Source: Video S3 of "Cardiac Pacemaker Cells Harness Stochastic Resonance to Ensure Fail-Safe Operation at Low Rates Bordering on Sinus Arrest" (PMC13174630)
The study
The authors image calcium in intact mouse sinoatrial node (SAN, the heart's pacemaker tissue), record from isolated rabbit SAN cells given sine-wave or noise currents, and run computer models, to ask how varied signals in the tissue contribute to the heartbeat.

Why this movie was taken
It is part of the description of calcium activity in intact tissue at single-cell level. Two SAN preparations are shown in greyscale: SAN #1 above, SAN #2 below. The calcium indicator is Fluo-4 (named for another movie of the set, presumably the same here); brighter means more calcium. Filmed with a high-speed camera, upper at 502.091 frames per second (2.557 s in total), lower at 656.581 (2.643 s in total); how movie frames map to real time is not stated, and the two panels may not share a time base. No drug treatment or genotype is given. Red boxes were drawn by the authors to mark areas of interest; the printed heading is also theirs. Scale bars 50 µm.

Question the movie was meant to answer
How does calcium signal change over space and time in cells inside the boxes, and how does this compare with the surrounding tissue?

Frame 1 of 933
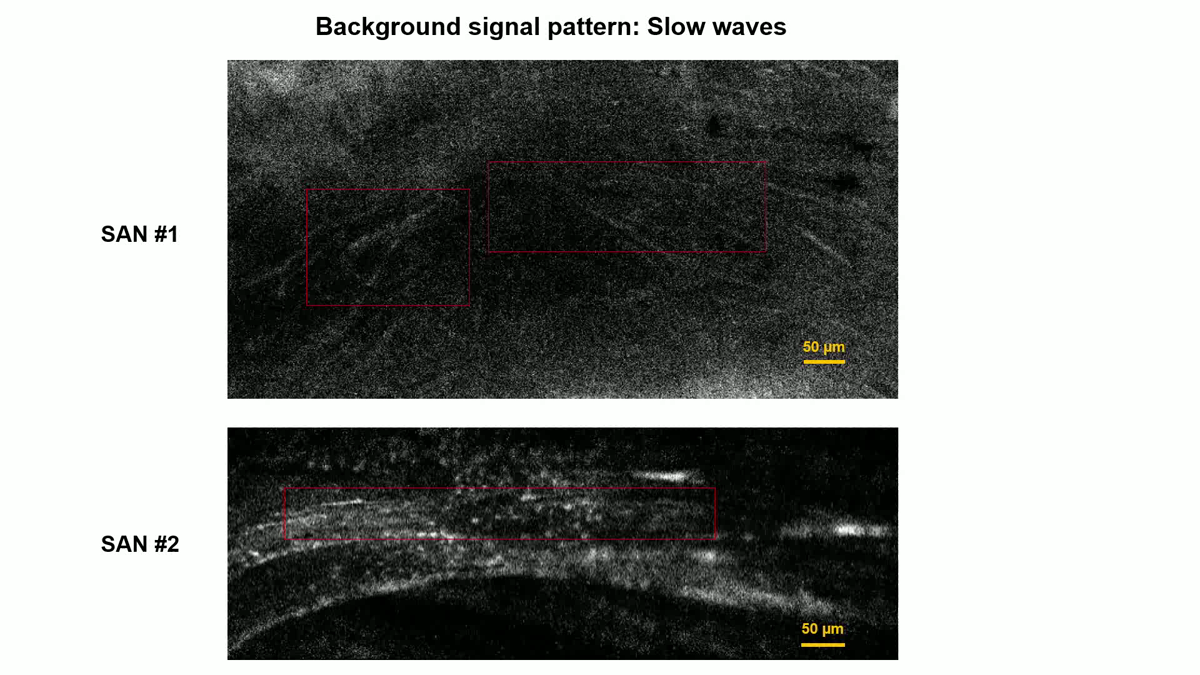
The sinoatrial node is a meshwork of thin, elongated pacemaker cells, electrically coupled through gap junctions, that starts each heartbeat. From other work, the ryanodine receptors of each cell release calcium from the sarcoplasmic reticulum late in diastole. Sodium-calcium exchange turns that calcium into inward current, which, together with HCN and calcium channel currents, brings the membrane to threshold. The action potential then opens L-type channels and raises calcium throughout the cell, before SERCA and the exchanger clear it. Not every cell need fire on every beat: many node cells fire at other rates or give only subthreshold signals (PMC9780451). The movie asks whether boxed cells carry slow calcium waves, as the authors' heading says, and how these relate to activity around them.

In SAN #1 only a few slender cells stand faintly above the noise in and near the boxes, so its phase in the beat cannot be read from this frame. In SAN #2, the cells form a curved bundle of parallel strands with patchy Fluo-4 signal: bright spots and short streaks lie within the box, while two brighter elongated patches, probably single cells or parts of them, lie outside it. These could be cells releasing calcium now, or simply cells with more dye or chronically high calcium; one frame cannot separate these, nor show a wave.

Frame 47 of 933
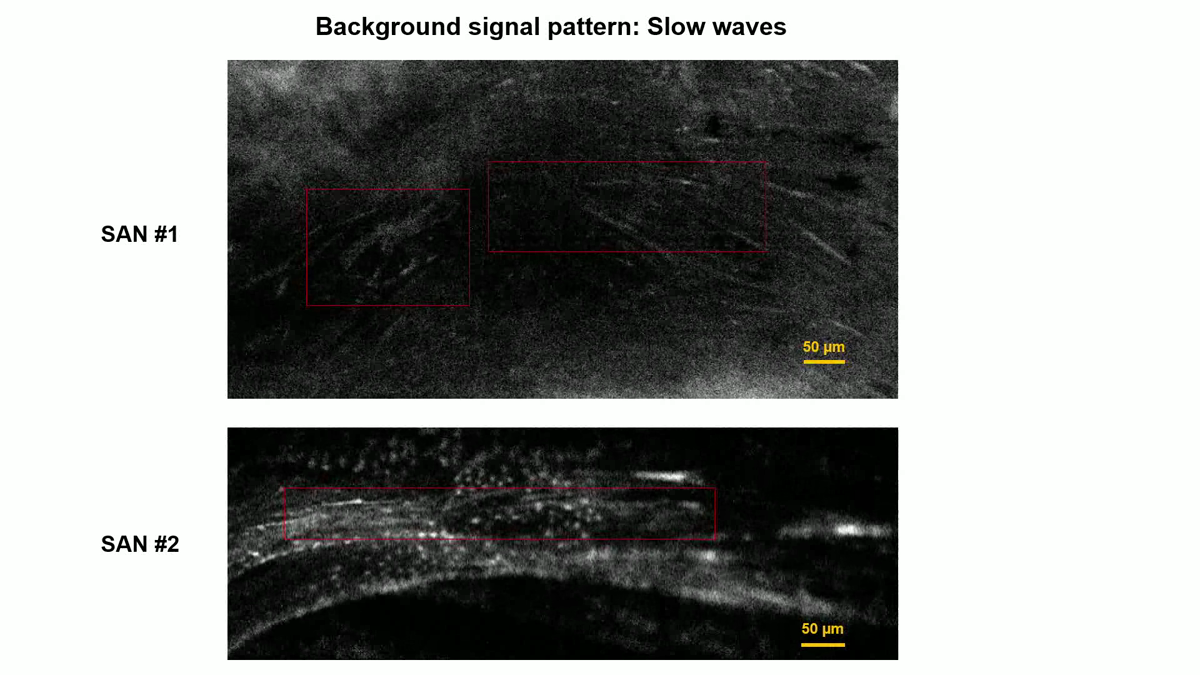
Both nodes fire shared calcium transients, the signature of an action potential spreading through coupled cells. SAN #1 fires twice: many slender cells inside and outside the boxes light up together at frames 3–7 and again at 31–35, fading between. The fast rise and slower fall fit L-type entry amplified by ryanodine receptor release, then clearance by SERCA and the exchanger. In SAN #2 the whole bundle, boxed strands included, rises from about frame 15 to a peak at 21–25 and then dims.

Some calcium signals are not beat-locked, and they move. Near the far right end of SAN #2's box, a short bright segment slides about 20 µm along its strand, through the beat. In SAN #1's left box a bright segment shifts along a cell of the main bundle. This is what a wave of ryanodine receptor releases, each site triggering the next, would look like. Well below that box, an unboxed thin streak lights at 27–31, just before the second beat.

The two bright patches outside SAN #2's box gain no more signal in the beat than the tissue around them, favouring heavy dye or chronically high calcium.

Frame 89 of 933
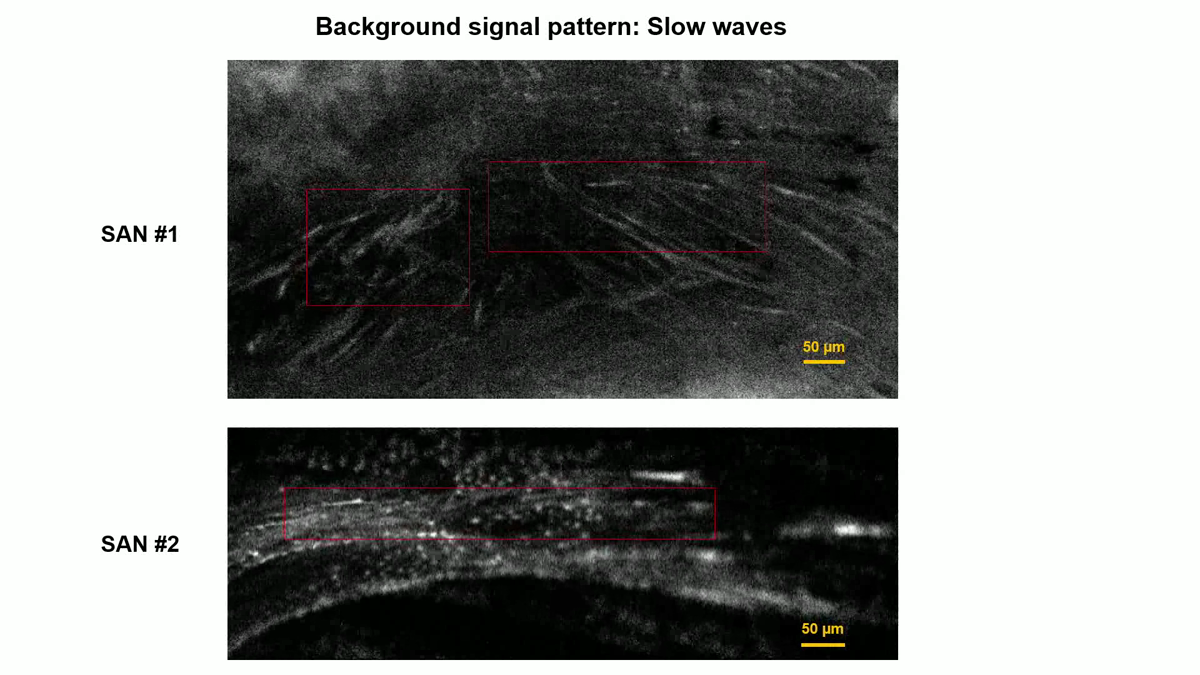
Both nodes keep beating while slow calcium waves travel along single cells between and through the beats. SAN #1 fires near frames 59 and 87, 26–28 frames apart; its slender cells join each time, as expected if coupling recruits them together. SAN #2 peaks at 61 and is low by 87. This transient lasts about half as long as SAN #2's first, which may partly reflect uneven playback at the start.

In SAN #1's left box, an oblique cell in the lower part carries a bright front from its upper end at frame 53 to about mid-cell by 81, roughly 0.6–0.7 µm per frame, without being reset by the beat at 59. In the right box another front moves along an upper cell, and a second cell lights at both ends by 81. Calcium diffusing from one release site to the next and opening its ryanodine receptors would explain such steady travel.

Not all local signals move: a short segment low in the left box stays bright in place at 63–70 as neighbours dim.

In SAN #2's box, a new front sets out leftward at about frame 55 from near the site where the other moves right.

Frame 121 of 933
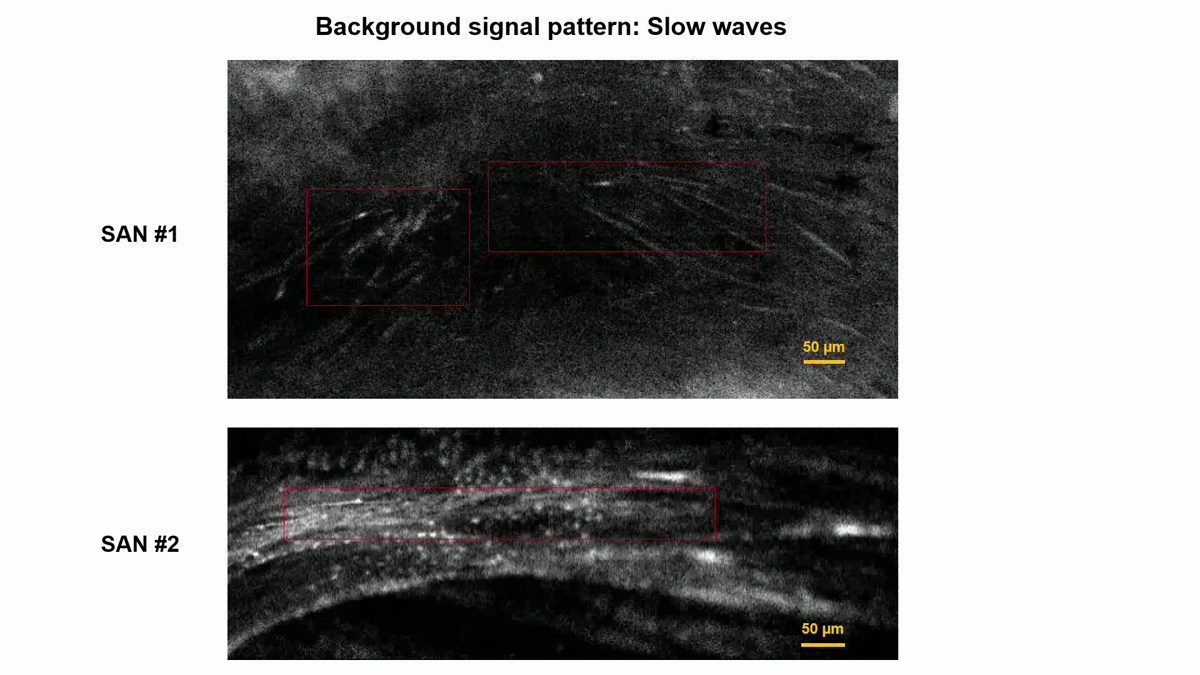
Both nodes fire again, and in SAN #1's right box two calcium waves meet head-on inside one cell. The upper cell that lit at both ends near frame 81 now shows its two fronts converging, and by about 105–120 they merge into one bright patch at mid-cell. Each front probably stops because the stores and ryanodine receptors ahead of it have just been used by the other.

SAN #1 is low near 105 and peaks at 113. By 121 cells below the left box have dimmed, while several inside stay brighter. Part of this is a slow wave creeping along an upper streak in that box; the rest may be slower SERCA and exchanger clearance. The wave in the oblique lower cell reaches its lower end by about 110.

SAN #2 peaks near 93 and is bright again at 121. In its box, the leftward front keeps travelling at a steady pace through both beats, and the rightward one fades by 121. Elsewhere a short segment of a strand among the round spots stays bright at about 95–115 without moving, so stationary release and waves coexist.

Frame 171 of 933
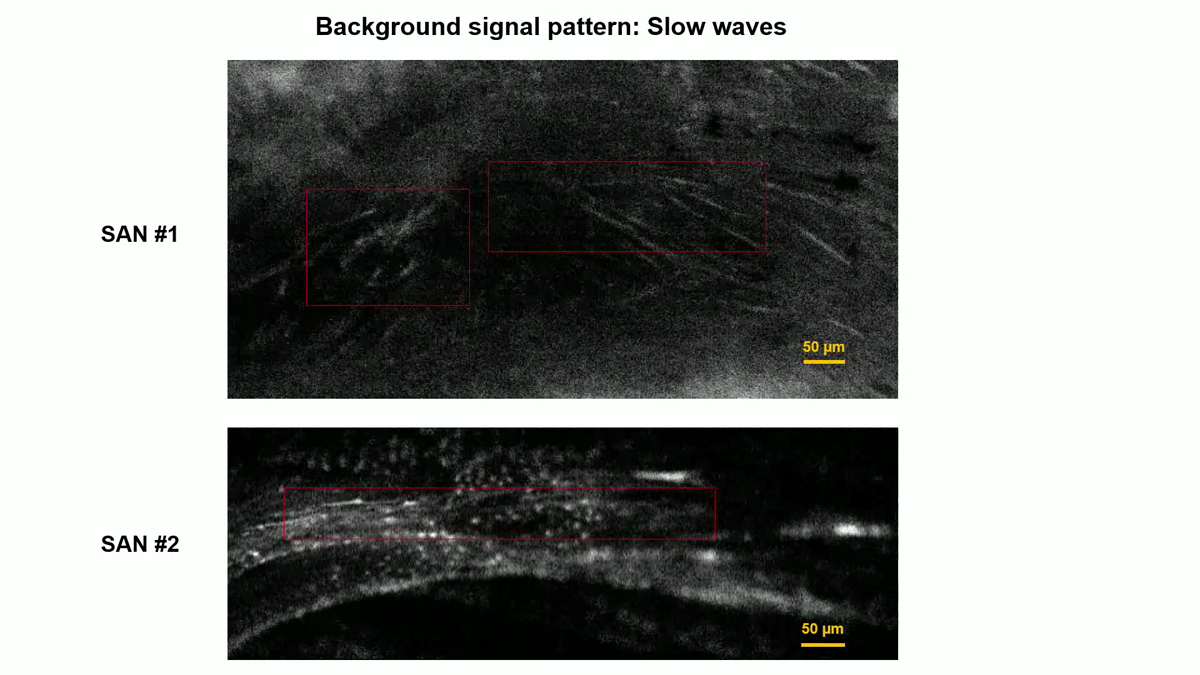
Both nodes keep their shared rhythm, and slow waves go on crossing several beats. SAN #1 peaks at frames 137 and 163; SAN #2 peaks at 153. Cells below SAN #1's left box rise with those inside but fall to half in fewer frames (about 4.5 against 6–7 on average), a repeatable difference that fits slower clearance or longer release in the boxed cells.

The merged patch left by the colliding waves in the right box fades by about 137, as calcium is cleared where both waves ended. In the left box, the bright part of the upper streak keeps advancing along its cell at about 0.3 µm per frame, half the pace of most other waves. Outside the boxes, a front starts down a cell just right of the right box, heading toward it.

In SAN #2's box, the leftward wave dies out near 143. Another wave sets off at about 130 in a strand beyond the persistently bright one and moves away from it through the 153 beat. These advances over tens of micrometres are wave travel along strands rather than release at fixed sites, probably passed between neighbouring ryanodine receptor clusters.

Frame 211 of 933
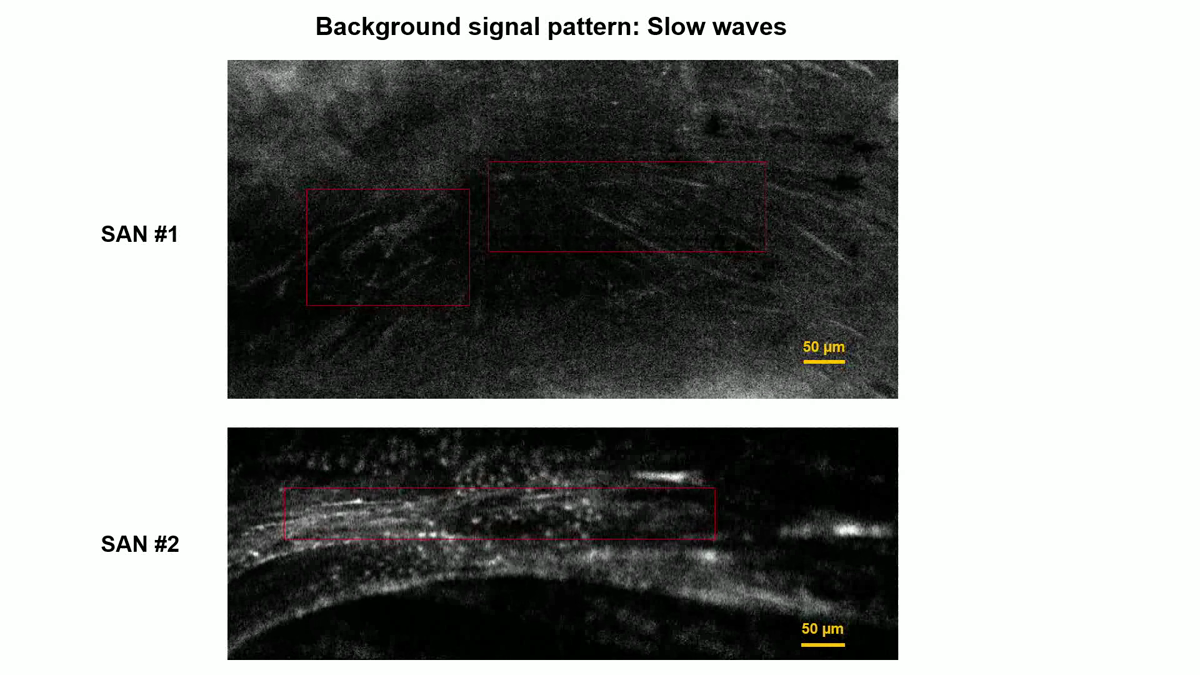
Each node fires once more, and new waves begin in cells of every box. SAN #1 peaks at frame 189, and cells below its left box again clear first. SAN #2 peaks at 185.

At the left edge of SAN #1's right box, a previously dark cell lights at one end by about 185–191 and the bright front starts moving along it, reaching some 15 µm from its start by 211. In the left box, the oblique lower cell starts its second wave at about 191, some 155 frames after its first. The same cell firing waves repeatedly suggests that its stores refill and its ryanodine receptors recover between them.

In SAN #2's box, one strand segment is bright from about 163, before the bundle rises, through the beat to about 205. It is probably a wave's origin, since signal then spreads along the strand. Below the persistently bright strand, another site lights near 187 and splits into two fronts travelling in opposite directions, as expected when release begins in mid-cell and recruits sites on both sides. The thin streak below SAN #1's left box lights again at 179, between beats.

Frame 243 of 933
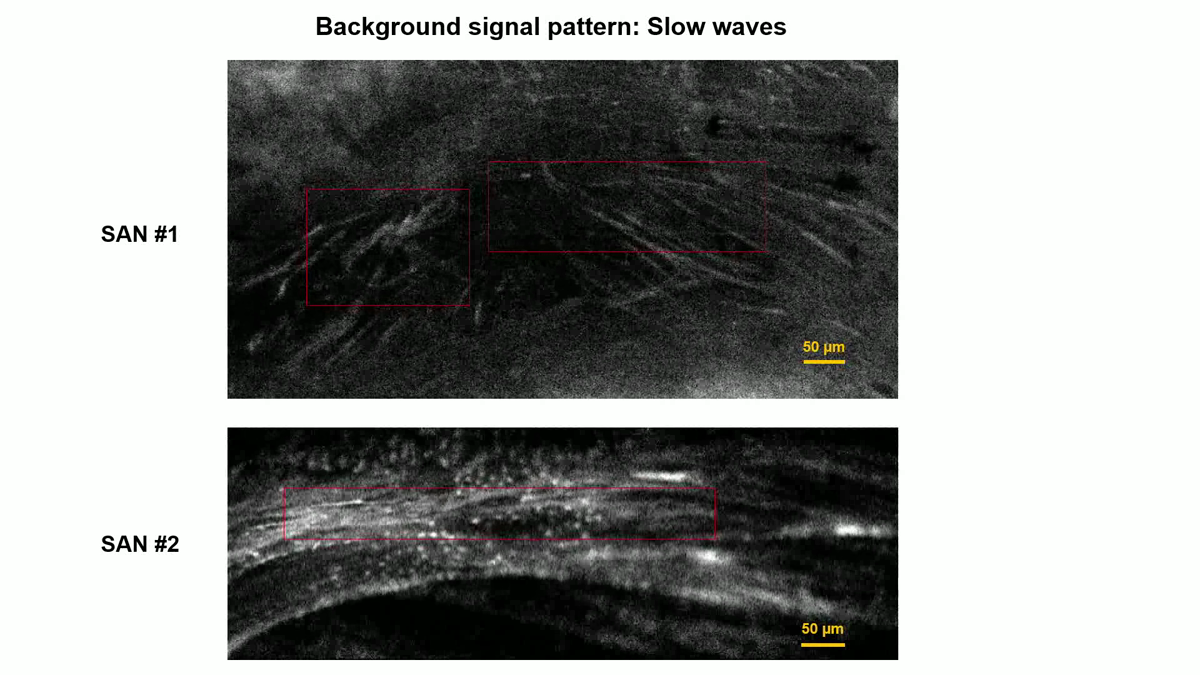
Both nodes fire twice, and slow waves progress in all three boxes at a pace set by the cells, not the beat. SAN #1 peaks at frames 213 and 241, SAN #2 at 213 and 243.

The wave that began at the left edge of SAN #1's right box is near mid-cell at 235, moving at about 0.7 µm per frame. Neither beat visibly brightens that cell, so it probably does not fire with its neighbours and carries only its own release. In the left box, the second wave in the oblique lower cell is about halfway, crossing both beats on a straight course. A short segment beside it glows in place around 221–227, as it did at 63–70.

Well below that box, the thin unboxed streak lights at 227–229, as neighbours relax, and fades soon after. It has done so at 29, 83, 127 and 179, so it follows a slower rhythm of its own.

In SAN #2's box, a front travels leftward along the curved strand among the round spots, and another runs the opposite way in a strand nearby. Sites releasing in strict order along one strand are best read as waves.

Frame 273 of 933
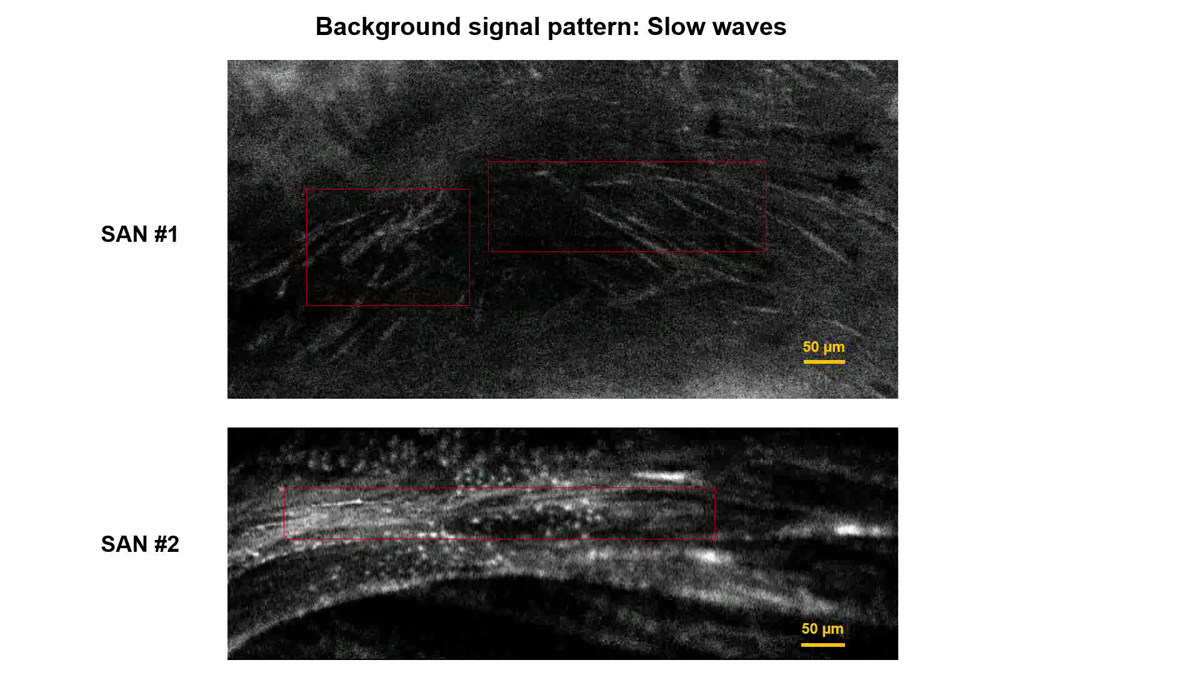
Both nodes finish one shared transient and fire the next, while two long waves reach the ends of their cells. SAN #1 is lowest near frame 261 and peaks at 269; SAN #2 is rising at 273. Cells below SAN #1's left box again dim first.

In the right box, the wave that began near 185 has almost crossed its cell by 261, about 60 µm, without slowing at any beat. Just outside that box, a front that started near 137 reaches the box edge by 269 after nearly 90 µm, so long waves are not confined to the boxes. In the left box, the oblique cell's second wave ends at its lower tip. A beat that emptied these stores should stop a wave; these continue, so such cells probably release little of their store with the beat.

A short upright cell just outside that box's lower corner brightens at 243 and 268 with the beat; it is a different cell from the out-of-step streak farther below.

In SAN #2, the curved strand's wave ends by about 257. The thin persistent strand brightens with the beat no more than its surroundings, favouring heavy dye. The round spots keep the same contrast throughout, so they probably are not beat-linked releases.

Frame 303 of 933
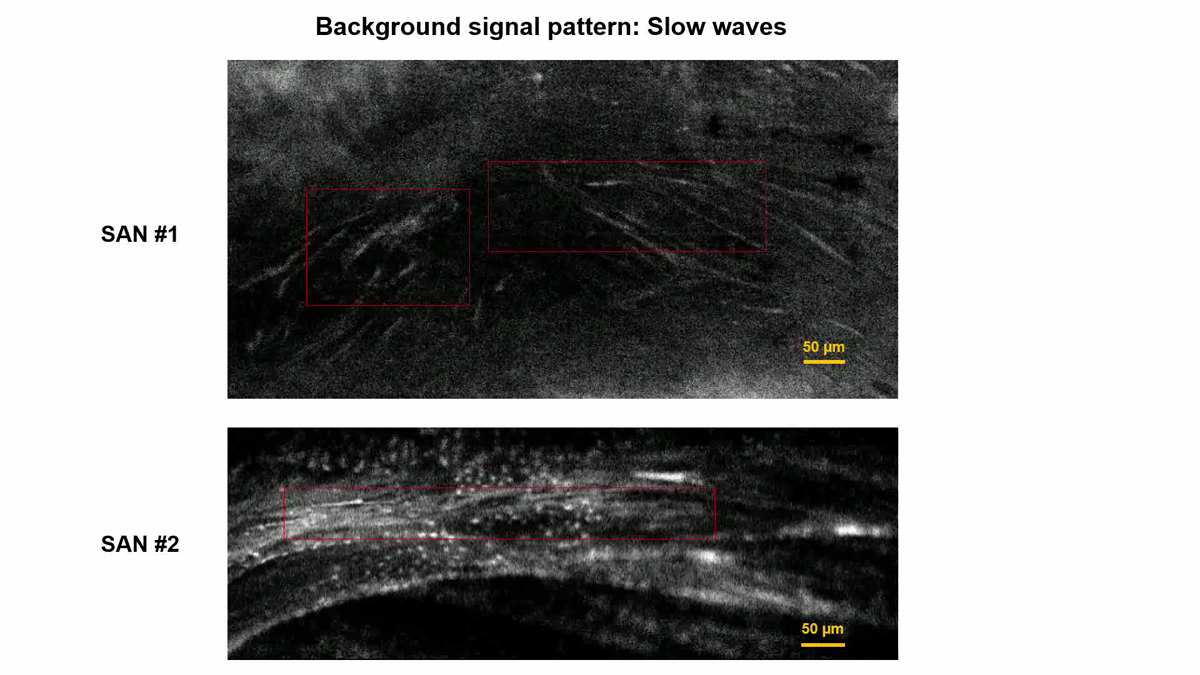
Both nodes relax and fire together once more, and the cell that held two colliding waves starts the same sequence again. SAN #1 reaches its low point near frame 291 and peaks at 297; SAN #2 stays low through 299 and fires by 303.

In SAN #1's right box, the upper cell is lit at both ends by 281–291 and its fronts are closing by 301, about 200 frames, or seven to eight beats, after it last did so. Repeating from both ends suggests that each end holds a preferred release site that recharges slowly. The wave at the box's left edge finishes near 285. Below the left box, the thin streak lights again at about 285 between beats, and a short streak in the upper left box stands out at 287–291.

In SAN #2's box, a short curved strand among the round spots brightens at about 278–290 and then weakens in place, so ryanodine receptors there release without launching a visible wave. Fainter, slower-fading segments shift a few tens of micrometres nearer the far end. The thin strand to its left remains bright, still favouring heavy dye.

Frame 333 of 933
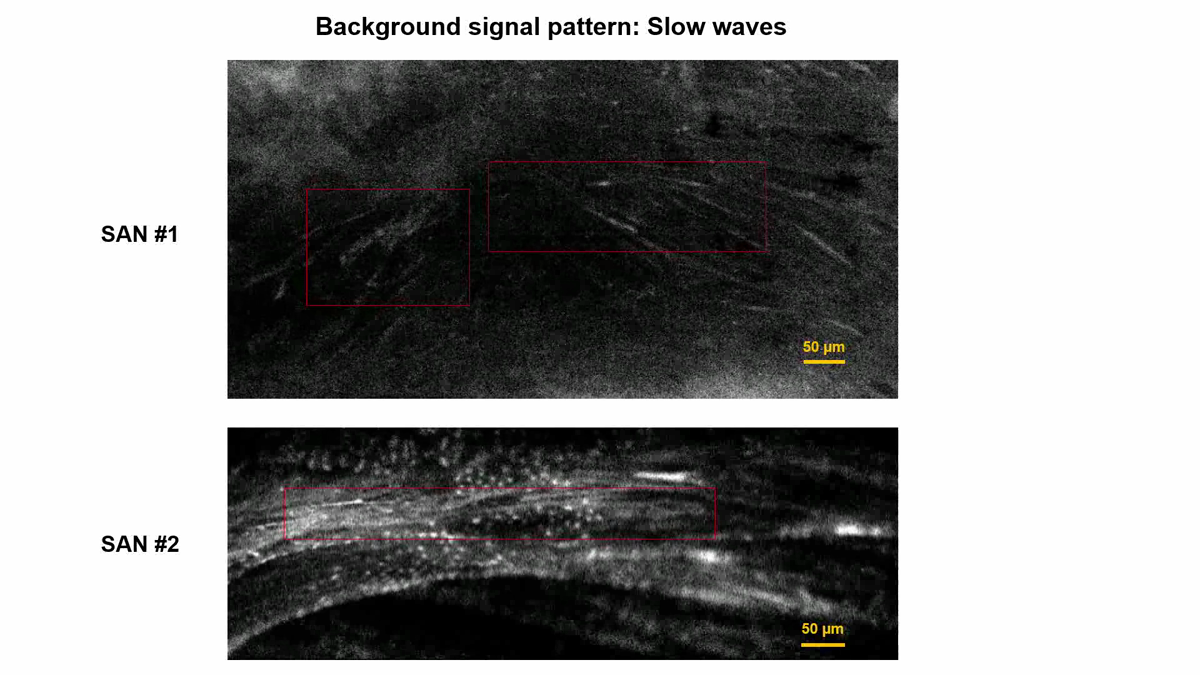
Both nodes complete another shared beat, and two waves again merge in SAN #1's right box. SAN #1 is low by frame 317 and peaks at 323; SAN #2 fires by 333, about 30 frames after 303. Cells below SAN #1's left box are almost gone by 308 and again by 333, whereas segments inside stay visible to about 313 and at 333. Such repeatable lag fits slower SERCA and exchanger clearance or prolonged ryanodine receptor release.

In the right box, the fronts closing on each other at 301 meet near 317–321 and form one bright patch at mid-cell that spans the beat. Its persistence is therefore a sequence of release, not heavy dye. Farther along the same row another wave advances through a neighbouring cell. In a long cell beneath them, a bright spot appears near 317 and strengthens, probably a new wave starting.

SAN #2 dims from 308 to 328, and its box is mostly beat-locked in this interval; the curved strand stays quiet in this diastole. The node's beat therefore continues whether or not obvious waves are under way, which says nothing yet about whether they influence it.

